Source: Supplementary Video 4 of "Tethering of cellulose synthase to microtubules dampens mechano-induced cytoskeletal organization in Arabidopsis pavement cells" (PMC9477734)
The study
The authors image cellulose synthase complexes (CSCs, which make cellulose at the plasma membrane) and cortical microtubules in living epidermal pavement cells of Arabidopsis cotyledons, and ask how the two relate to each other, to cell shape and to mechanical stress.

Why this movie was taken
It compares a wild-type cell (top row) with a pom2-8 mutant cell (bottom row). pom2-8 affects CSI1/POM2, a protein known to connect CSCs to microtubules. Left column: microtubules (mCHERRY-TUA5, magenta). Middle: cellulose synthase (GFP-CESA3, green). Right: computer-detected CSC spots (green), labelled as a developing average projection, apparently built up over successive frames, so its changing look partly reflects the processing. Yellow lines are cell outlines. Images are spinning-disk confocal stacks projected at the cell surface. The matching figure uses cotyledons 48 h after dissection from the seed coat; the movie's stage is probably the same but is not stated. Frames are 1 min apart, 0 to 15 min. Scale bar 10 µm.

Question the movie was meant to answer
How are CSCs arranged and how do they move, relative to the microtubules and the cell outline, in each genotype?

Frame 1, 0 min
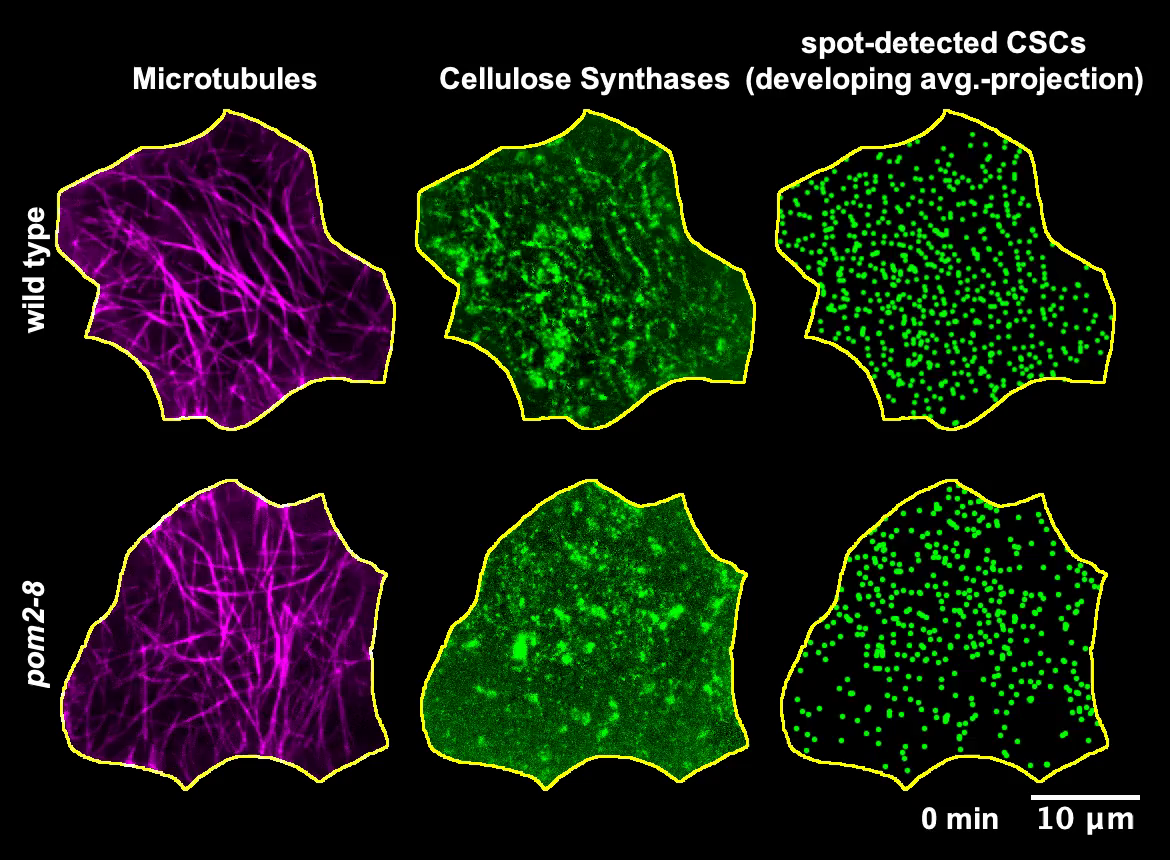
These are the outer faces of two cotyledon pavement cells, where the wall is being built. Cellulose synthase complexes (CSCs) sit in the plasma membrane and spin out cellulose, and in other work the force of that polymerisation pushes them along at a few hundred nanometres per minute. Cortical microtubules just beneath the membrane guide CSC delivery and tracks, with CSI1/POM2 as the linker. Guided tracks would set the direction of wall reinforcement, and so how a lobed cell resists stress. The pom2-8 cell tests what remains of CSC order when that linker is impaired.

At this moment both cells hold a well-developed microtubule array. In the wild type, long curved bundles sweep across the cell and a finer mesh criss-crosses one side; in pom2-8, bundles run mostly along one axis, crossed by arcs, so the mutant has not lost its potential tracks. Wild-type GFP-CESA3 already forms beaded rows along one flank, parallel to the microtubules there, as expected of guided CSCs. The mutant shows scattered puncta without obvious rows. The larger bright bodies in both cells are probably Golgi or other CESA-carrying compartments, which obscure CSCs at the membrane. Detected CSCs are still isolated points, sparser at one end of the mutant cell; a single time point cannot show their paths.

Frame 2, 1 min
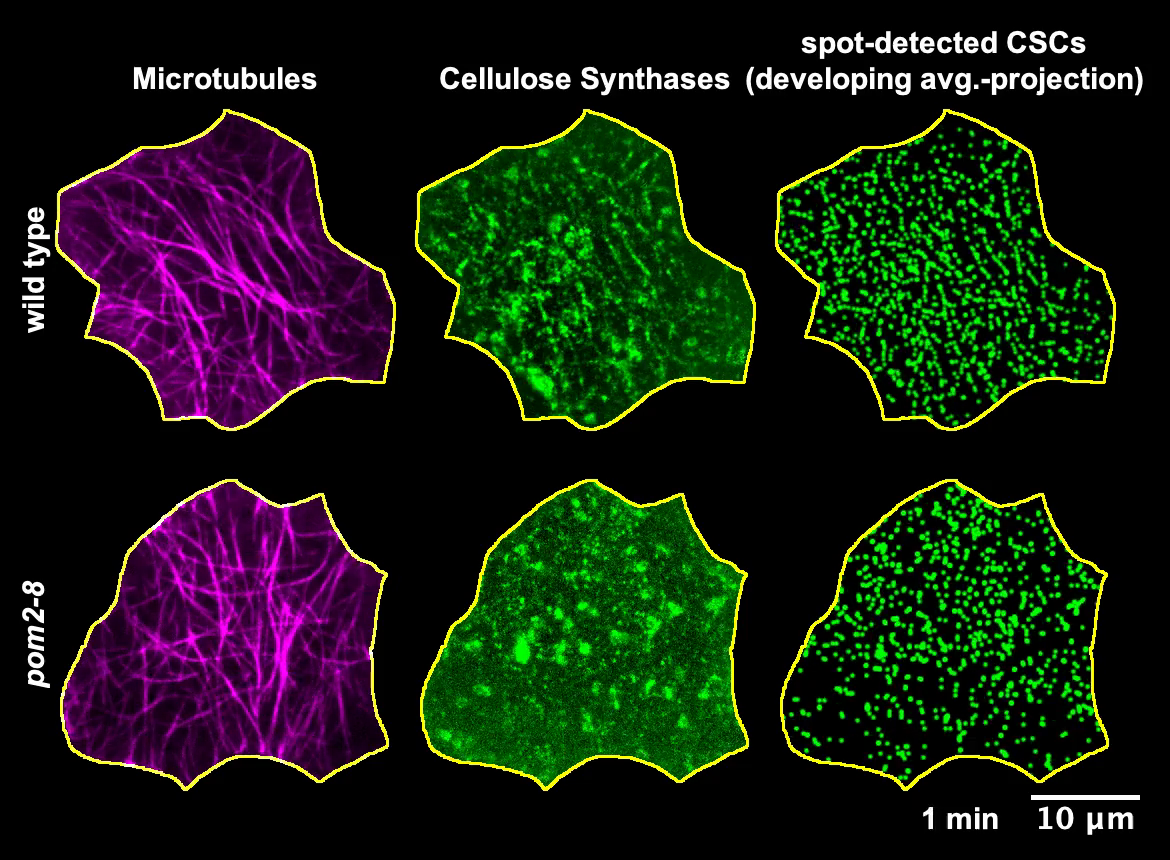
Within one minute wild-type CSCs are beginning to show shared headings. The accumulating detections link into short dashes and chains, clearest on the flank where GFP-CESA3 was already beaded, and they run parallel to the microtubule bundles there. At the 300-350 nm per minute known from hypocotyls (PMC3952479), a CSC would advance only a little over half the width of a detected spot in this minute, so these chains probably combine neighbours on the same track with small steps along it. In pom2-8 the detections also become denser, with some touching pairs but few extended rows; much of the increase in both cells is simply a second time point being added.

The microtubules are remodelling faster than the CSCs can travel: main wild-type bundles persist while the finer filaments around them, including those in the side lobe, rearrange. The mutant keeps its main bundles too. A bright CESA compartment now lies near the wild-type cell's lower edge, probably a Golgi body or cluster carried there by streaming, whereas the largest mutant body has barely moved.

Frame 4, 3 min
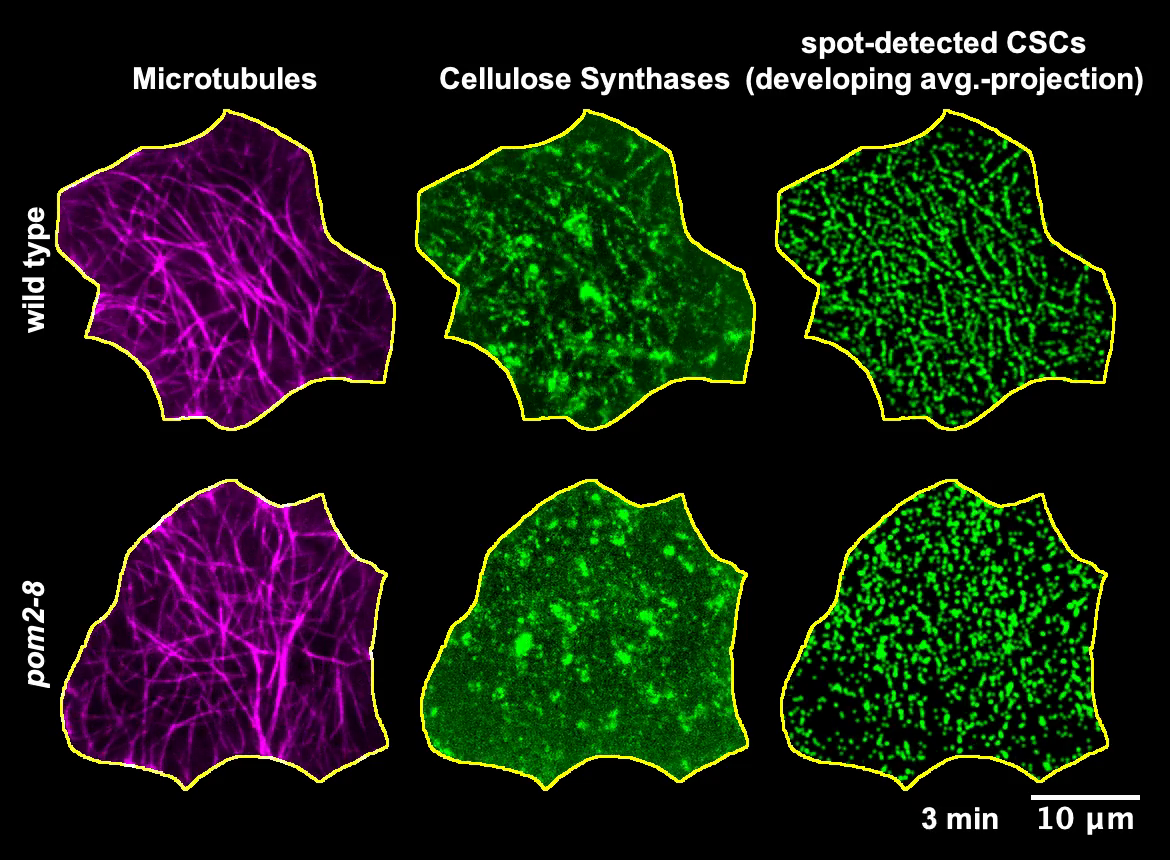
Wild-type CSCs are now resolving into shared tracks. Detections join into near-continuous lines several micrometres long, most clearly on the flank with the early beaded rows, where they follow the local microtubule direction; a few lines near the upper edge run across that direction. A single CSC at typical speeds would cover only about 1 µm in three minutes, so each line probably records several complexes following one another.

In pom2-8, detections grow denser but mostly form short, blunt clusters, and one end remains sparse. Its microtubules still offer tracks, with a strong bundle along the main axis, so poor coupling explains this better than missing microtubules. Slower CSCs, reported at about 70% of normal speed in csi1 null mutants (PMC3952479), or noisier detection could contribute.

The thick central wild-type bundle has loosened into several thinner ones. CESA compartments also reshuffle there, while the mutant's largest body stays nearly in place.

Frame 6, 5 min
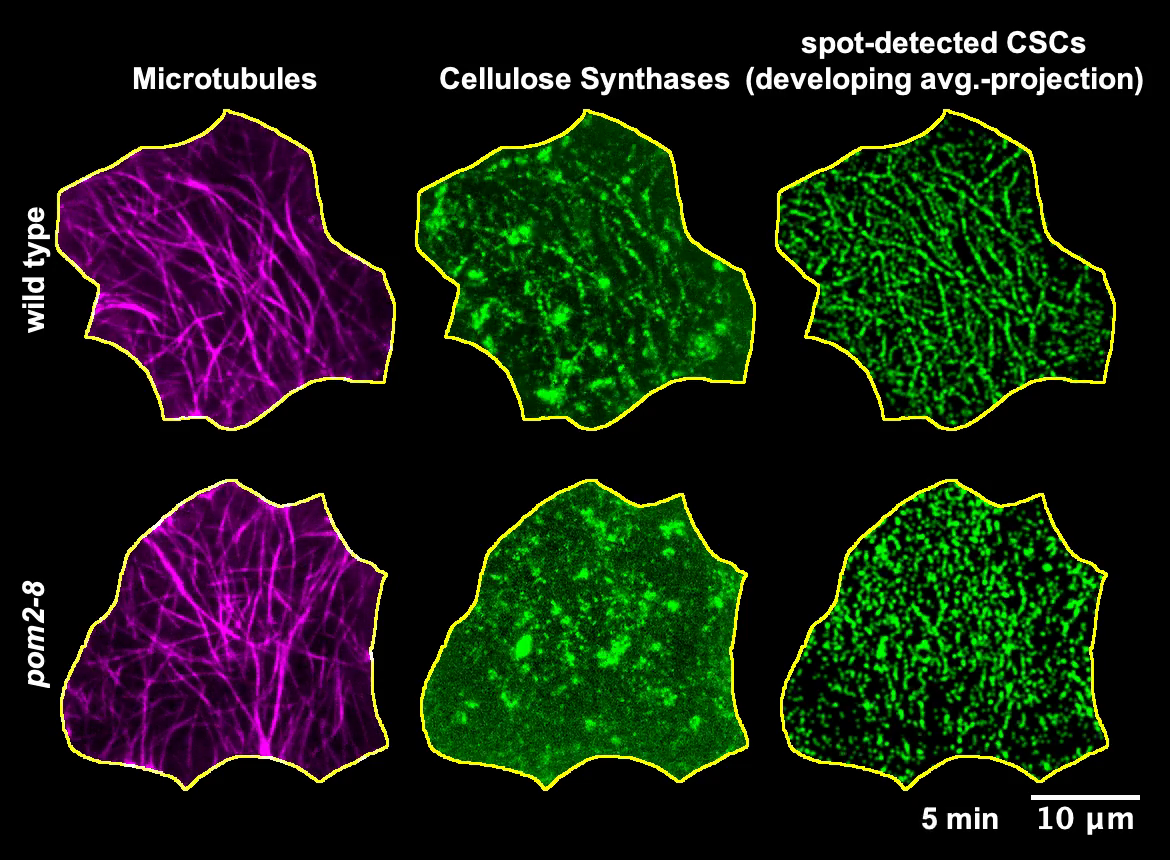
Wild-type CSCs are consolidating a network of tracks over much of the cell rather than on one flank only. In the live GFP-CESA3 signal the beaded rows on that flank remain aligned with the microtubules, so the order is not only a product of accumulation. Elsewhere the detected lines cross, suggesting that complexes on differently oriented tracks are active in the same area.

The microtubules keep changing: the central wild-type bundles are more spread out, and a curved bundle stands out beside an indentation of the outline. CSC lines persist nonetheless, perhaps because complexes keep moving along existing cellulose after a microtubule leaves, as reported in other work.

In pom2-8, some detections now elongate into short dashes roughly along the main axis, so some directional order probably remains, but long tracks are still rare. Its thick bundle has loosened and a diagonal one has become prominent, showing that the array remodels without CSCs forming matching long rows. Its largest CESA body remains in place.

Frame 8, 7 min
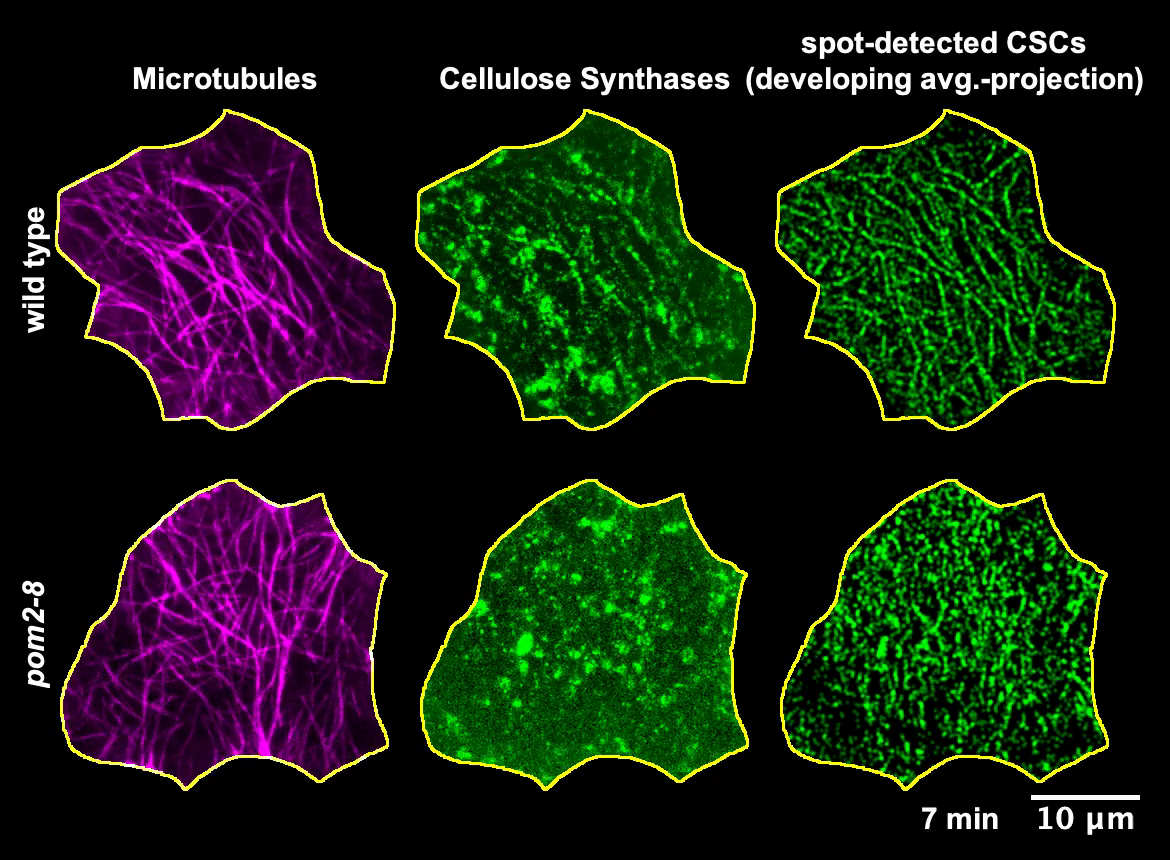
CSCs are travelling both ways along their tracks in the wild-type cell, at about 0.23 µm per minute. Over these first seven minutes live GFP-CESA3 spots are typically displaced by about 0.4 µm after two minutes and 0.7 µm after three, along the local microtubule direction. The detected lines become finer and more continuous. Averaging weakens spots seen only once, so this sharpening means complexes repeatedly occupy the same narrow paths; their steady layout says less, because most of the average is already minutes old. Meanwhile central microtubules gather into thick, crossing bundles, probably by dynamic growth and zippering, and the curved bundle beside the indentation fades.

In pom2-8 the CSCs also move both ways, but slower: about 0.3 µm in two minutes and 0.5 µm in three. Their detections still form mostly short, thick dashes, many roughly along the main axis, so complexes share a rough heading without keeping to common narrow lanes. The diagonal bundle loses prominence among finer filaments, while the strong bundle near the lower edge persists. A central cluster of CESA bodies breaks up while the largest stays put, so mutant compartments are not generally immobile.

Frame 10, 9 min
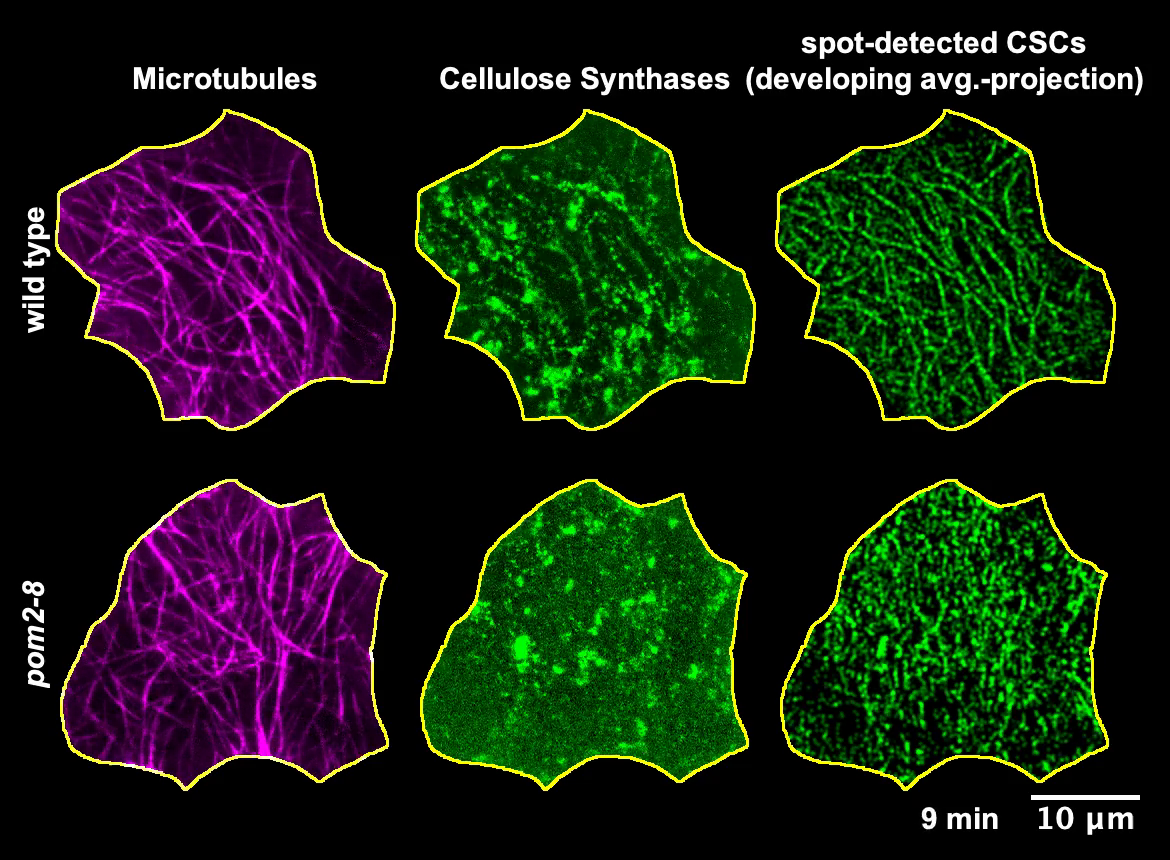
Wild-type CSCs follow where the microtubules have been, with a delay. Live GFP-CESA3 rows of the last five minutes match the microtubules of the first five minutes at least as well as the current ones, whereas the early CSC rows matched the later microtubules poorly. Order therefore probably passes from the array to the CSCs, which then hold their course for some minutes; existing cellulose could do the holding. The array keeps turning over: the thick crossing bundles thin in these two minutes, leaving loops and a finer mesh, while curved bundles gather toward the flank with the beaded rows and run nearly parallel to the CSC lines. The accumulated lines scarcely change, but one more minute adds only a tenth to them.

In pom2-8, a diagonal bundle is again prominent and the bundle near the lower edge persists, yet the live CSC pattern barely matches the microtubules, now or earlier. Detections sharpen slightly into dashes along the main axis, but few join into long lanes. This strengthens the case for residual direction without shared paths; older cellulose or remaining linker activity, perhaps from the related CSI3, might supply it.

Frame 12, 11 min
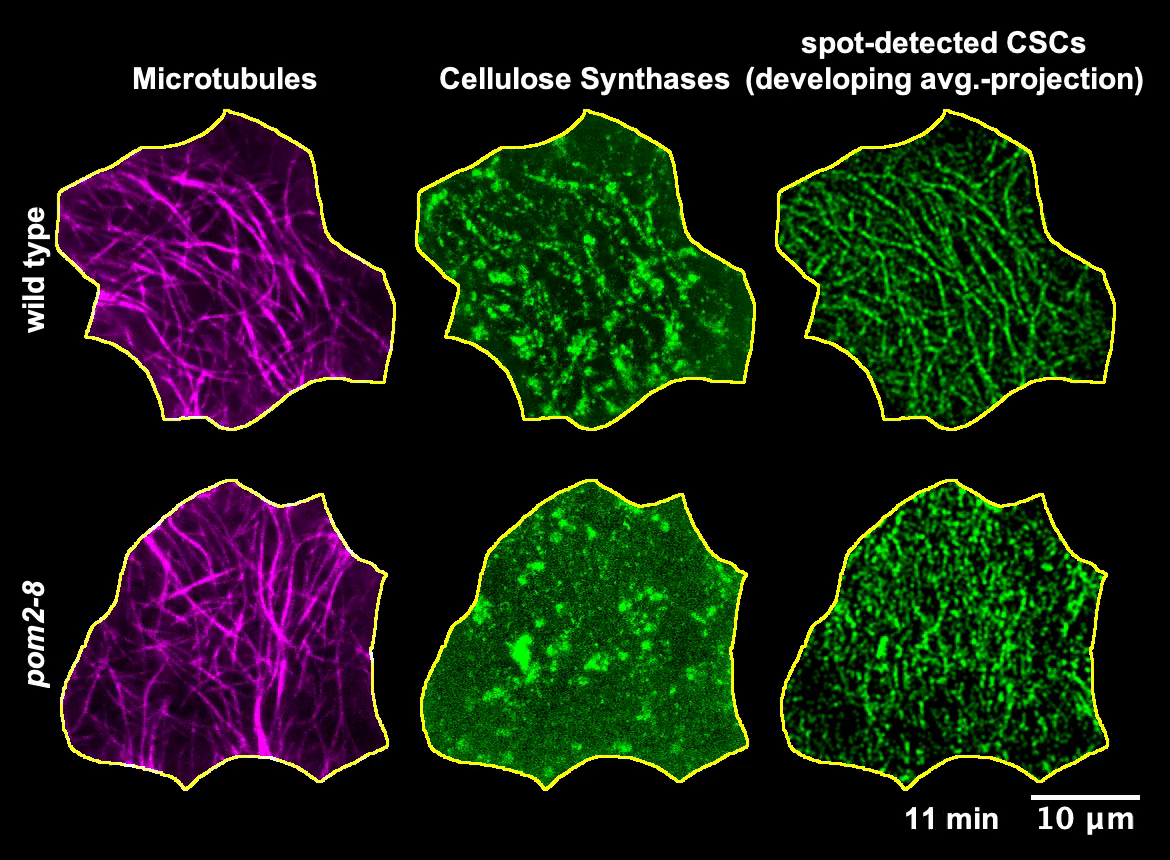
Wild-type CSCs are still running in rows beyond the flank where they first stood out, now visible in the live GFP-CESA3 signal itself. Large CESA bodies near the upper edge disperse, and beaded rows show there and through the centre, roughly along the sweeping microtubule arcs. The compartments probably moved with streaming and had been masking complexes already in the membrane, so this need not mean new delivery. Central microtubule loops give way to long arcs over the same two minutes, and one arc starts to extend across the lower cell. Filaments also show again in the side lobe, where few were visible two minutes ago. The accumulated CSC tracks barely change, but each minute now adds less than a tenth to that average, so the live rows are the better evidence for lasting order.

In pom2-8, filaments gather into a stronger bundle along the main axis, while a short oblique bundle appears beside it. The accumulated CSCs form no matching long lane, and their dashes change little. That average would show a late response only weakly, but live GFP-CESA3 shows no clear new row either. Weak coupling therefore remains the better explanation than missing tracks.

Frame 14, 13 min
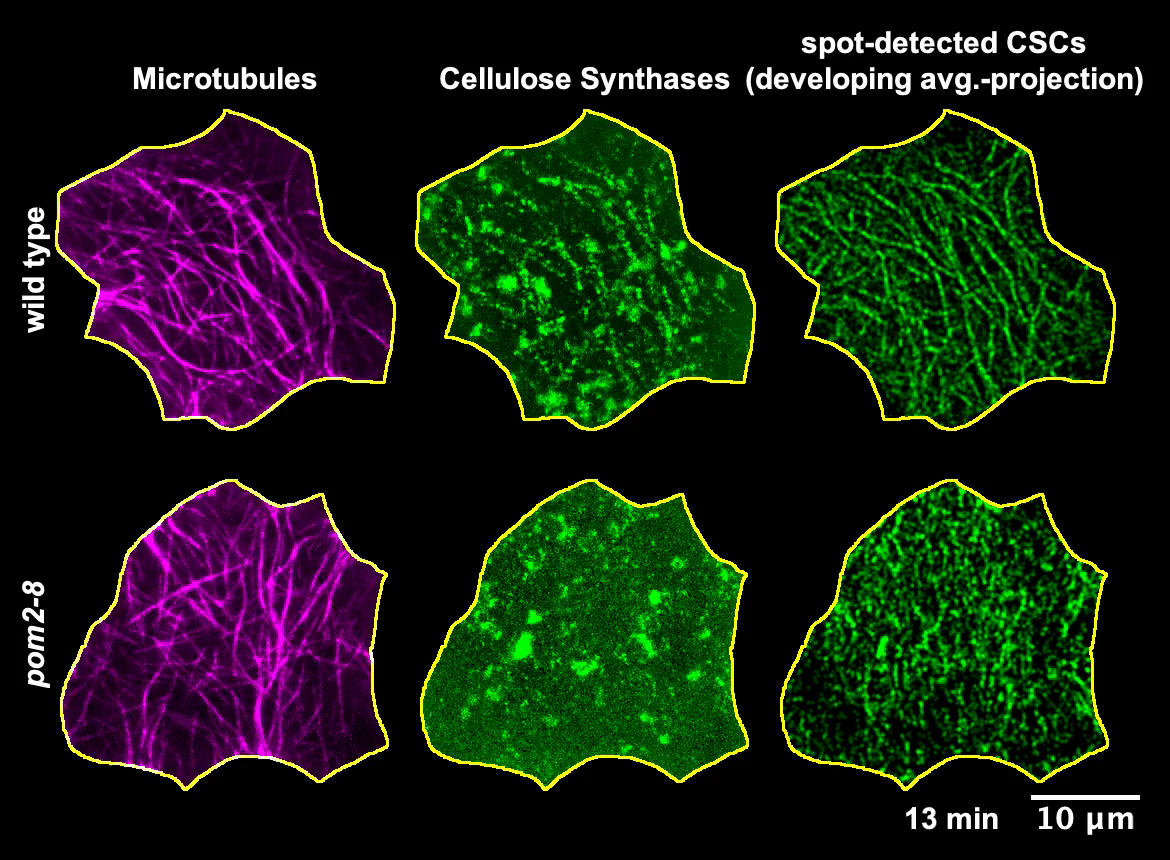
Wild-type CSCs hold their rows while the microtubule array rearranges around them. As CESA compartments gather into rounder clusters near the centre and lower edge, live GFP-CESA3 resolves beaded rows over the upper cell and the flank, still parallel to the microtubule arcs, which have strengthened into long, smooth bundles. Microtubules also complete a broad arc across the lower cell, at an angle to many accumulated CSC tracks. Most of its course was already laid down two minutes ago; it has since brightened and gained its last few micrometres. A single microtubule could grow that far, since plus ends in cotyledon epidermis advance about 7 µm per minute (PMC5443160), although the brightening suggests that several filaments have joined. No clear CSC row lies along the whole arc yet; complexes may need minutes to be recruited.

In pom2-8 the main-axis bundle splays into several strands and the oblique bundle lengthens, yet GFP-CESA3 remains scattered puncta and the dashes keep their pattern. A smaller CESA body now sits beside the largest, which stays put, so compartment traffic continues although shared CSC lanes do not form.

